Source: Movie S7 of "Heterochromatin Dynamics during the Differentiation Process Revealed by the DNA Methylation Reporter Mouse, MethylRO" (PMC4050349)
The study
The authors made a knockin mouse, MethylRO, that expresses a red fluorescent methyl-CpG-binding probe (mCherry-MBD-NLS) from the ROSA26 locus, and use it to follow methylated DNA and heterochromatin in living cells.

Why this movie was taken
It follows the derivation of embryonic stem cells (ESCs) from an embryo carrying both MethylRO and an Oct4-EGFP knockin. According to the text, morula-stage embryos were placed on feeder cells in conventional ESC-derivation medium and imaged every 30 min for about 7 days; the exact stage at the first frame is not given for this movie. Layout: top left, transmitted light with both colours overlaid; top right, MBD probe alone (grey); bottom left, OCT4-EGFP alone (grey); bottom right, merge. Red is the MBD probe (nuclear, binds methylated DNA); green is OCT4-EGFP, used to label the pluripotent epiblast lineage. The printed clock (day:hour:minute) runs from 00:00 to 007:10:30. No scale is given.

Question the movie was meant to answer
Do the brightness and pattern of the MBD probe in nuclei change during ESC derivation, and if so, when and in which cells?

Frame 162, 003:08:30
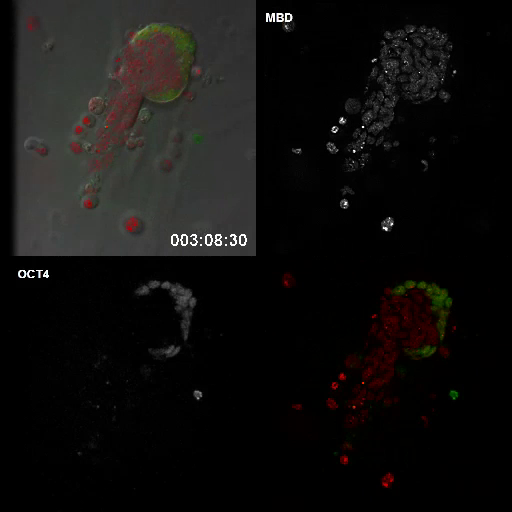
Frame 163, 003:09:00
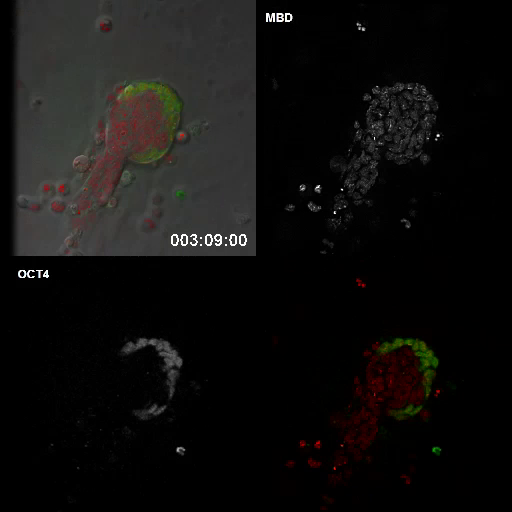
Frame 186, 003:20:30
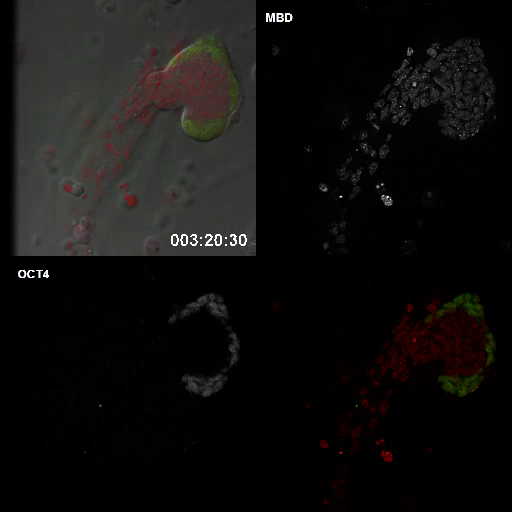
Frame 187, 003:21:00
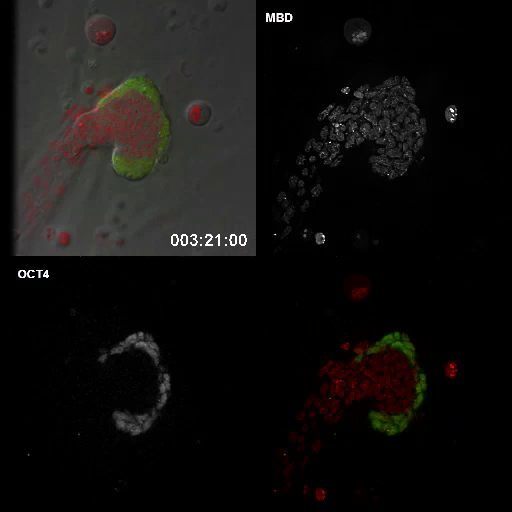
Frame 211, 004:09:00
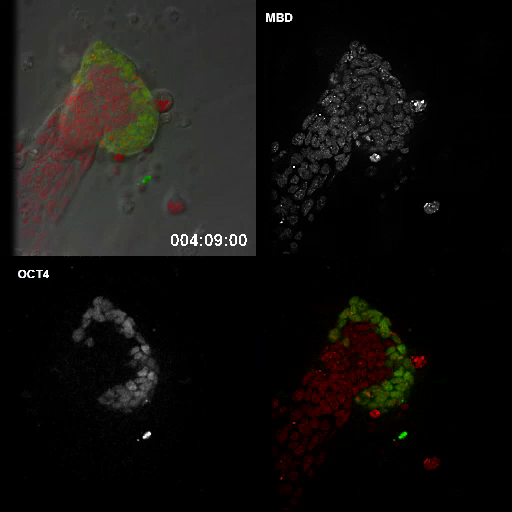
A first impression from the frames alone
The OCT4 boundary stays sharp for more than three days while both tissues grow, and core nuclei near it look elongated and ordered. Seen: from about 003:06:00 to 006:19:00 most nuclei on either side of the line are clearly positive or negative, with few intermediates and few stray positive cells in the core. The core gains nuclei as the layer thickens. Many core nuclei look elongated and closely packed, some roughly perpendicular to the interface (003:09:30, 006:09:00). Inference: this is what two separately proliferating, non-mixing tissues would give, perhaps with an epithelial core or a basement membrane between them. If core cells were continually made by OCT4 loss at the interface, EGFP's slow decay should leave a graded rim of dim nuclei. The lack of an obvious rim argues against a large continuing flux. This is separate from how the enclosure formed.

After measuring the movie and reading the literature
Stem-cell shell and OCT4-negative core stay distinct
In one mouse embryo being turned into stem cells, the line between an outer OCT4-positive layer and an OCT4-negative core stayed abrupt in all 57 frames sampled over about three and a half days, but because the green label is fused to OCT4 itself, this cannot rule out cells crossing the line and switching OCT4 off quickly.

Not testable here: whether any cell crossed the line, what the core is, and whether a basement membrane separates the two. One test also came out against the first reader's reasoning. That reader argued that slowly decaying EGFP would mark cells that had recently lost OCT4. Figure S3 shows instead an OCT4-EGFP fusion, so the green follows the lifetime of OCT4 protein.

What is seen, in one embryo and one section: an OCT4-positive cap spreads round an OCT4-negative core from day 3 and forms a ring. The line is abrupt. If green marked core nuclei near the line, it should follow the nuclear label. At 5-12 px inside, that slope is below 0.05 in 53 of 57 frames (47 of 57 without masking strays) against about 1 in the layer, and in all 57 frames it is less than half of what an added steep gradient gives. Green haze in the late core is equal in nuclei and gaps.

What goes against a perfectly clean line: within the first half nucleus, 6 of 57 frames exceed 0.1. Intermediate nuclei rise from 21 of 661 to 147 of 1,523 between the first and last periods, and 4-12 small positive objects lie in the core from frame 255, a few of them dim and nucleus-sized. Early frames are partly clipped to zero.

Both areas grow in section with doubling times of 24 and 26 h. Whether this means separate growth is inference. If all core growth came by conversion, 7 dim nuclei would be expected at frame 317 for a 1 h half-life of the fusion, 13 for 2 h and 25 for 4 h, against a list of 8 objects including two bright puncta. Full conversion is therefore disfavoured only if the fusion persists some hours, and I found no value for that.

The orientation claim fails. Of 206 elongated core nuclei near the line, 107 are near-parallel to it and 41 near-perpendicular; the structure tensor agrees in 55 of 57 frames. Only the stalk outside the shell points the other way. This gives no support for a columnar core epithelium.

Figure 6A already prints the arrangement; the passages read do not discuss the border. Stable sorting of pluripotent and trophoblast compartments is known in stem-cell embryos. No second movie reaches this stage. An ordinary, suggestive case: lineage tracing and CDX2, GATA6 and laminin stains would decide it.

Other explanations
(1) Core fed substantially by OCT4 loss at the line with fast loss of the fusion protein: about 25%. For: fusion reporter, dim objects from day 5, weak signal in the first 2.5-5 px in some frames. Against: no pattern 5-12 px in; core and layer have similar area growth. (2) Small late contribution from crossing or trapped positive cells on top of separate growth: about 50%, compatible with the main account. For: 4-12 objects per section from frame 255. Against: some are puncta or section artefacts, origin not tracked. (3) Sharp line made by display or optics: about 5%. Against: panel-to-merge relation near linear, intermediates visible, little zero clipping after frame 260 (0.9%). For: 15% clipping before frame 200. (4) Epithelial core standing on the line: not supported, 107 parallel v 41 perpendicular. Basement membrane: cannot tell.

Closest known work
Nearest opened: PMC9481465 (passages). ES and TS cells sort into distinct compartments by a cadherin code and then become relatively immobile. Same: pluripotent and other compartment stay separate. Differs: stem-cell assemblies with known lineages; here a whole embryo on feeders with OCT4-positive cells outside an unidentified core. Left as new: only the measured persistence and tangential packing in one derivation outgrowth. PMC10157138 (passages): polar trophectoderm proliferates into extraembryonic ectoderm; a candidate identity, not a test. PMC6004995 (passages): bulk expression in blastocyst outgrowths, no spatial boundary. PMC6759502 (passages): OCT4 fusion reporter in ES cells, SOX2 raises OCT4 half-life by 50%; no number found. PMC3925315, PMC7788919 (not opened): adhesion sorting in ES aggregates. Yamagata 2010 (Dev Biol 346:90; Oct4-reporter imaging of derivation) was not retrievable and may already describe this.

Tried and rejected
The slow-EGFP-decay argument, used in my first version, is withdrawn. Raw profile shoulder is mainly haze beyond 5 px. Edge width is uninformative about gradients. Perpendicular order rejected. Stray tracking drifted, so no decay time or origin is claimed. Early segmentation with gaps replaced before counting. An OCT4 half-life was sought and not found. Literature searches gave no paper on this border.

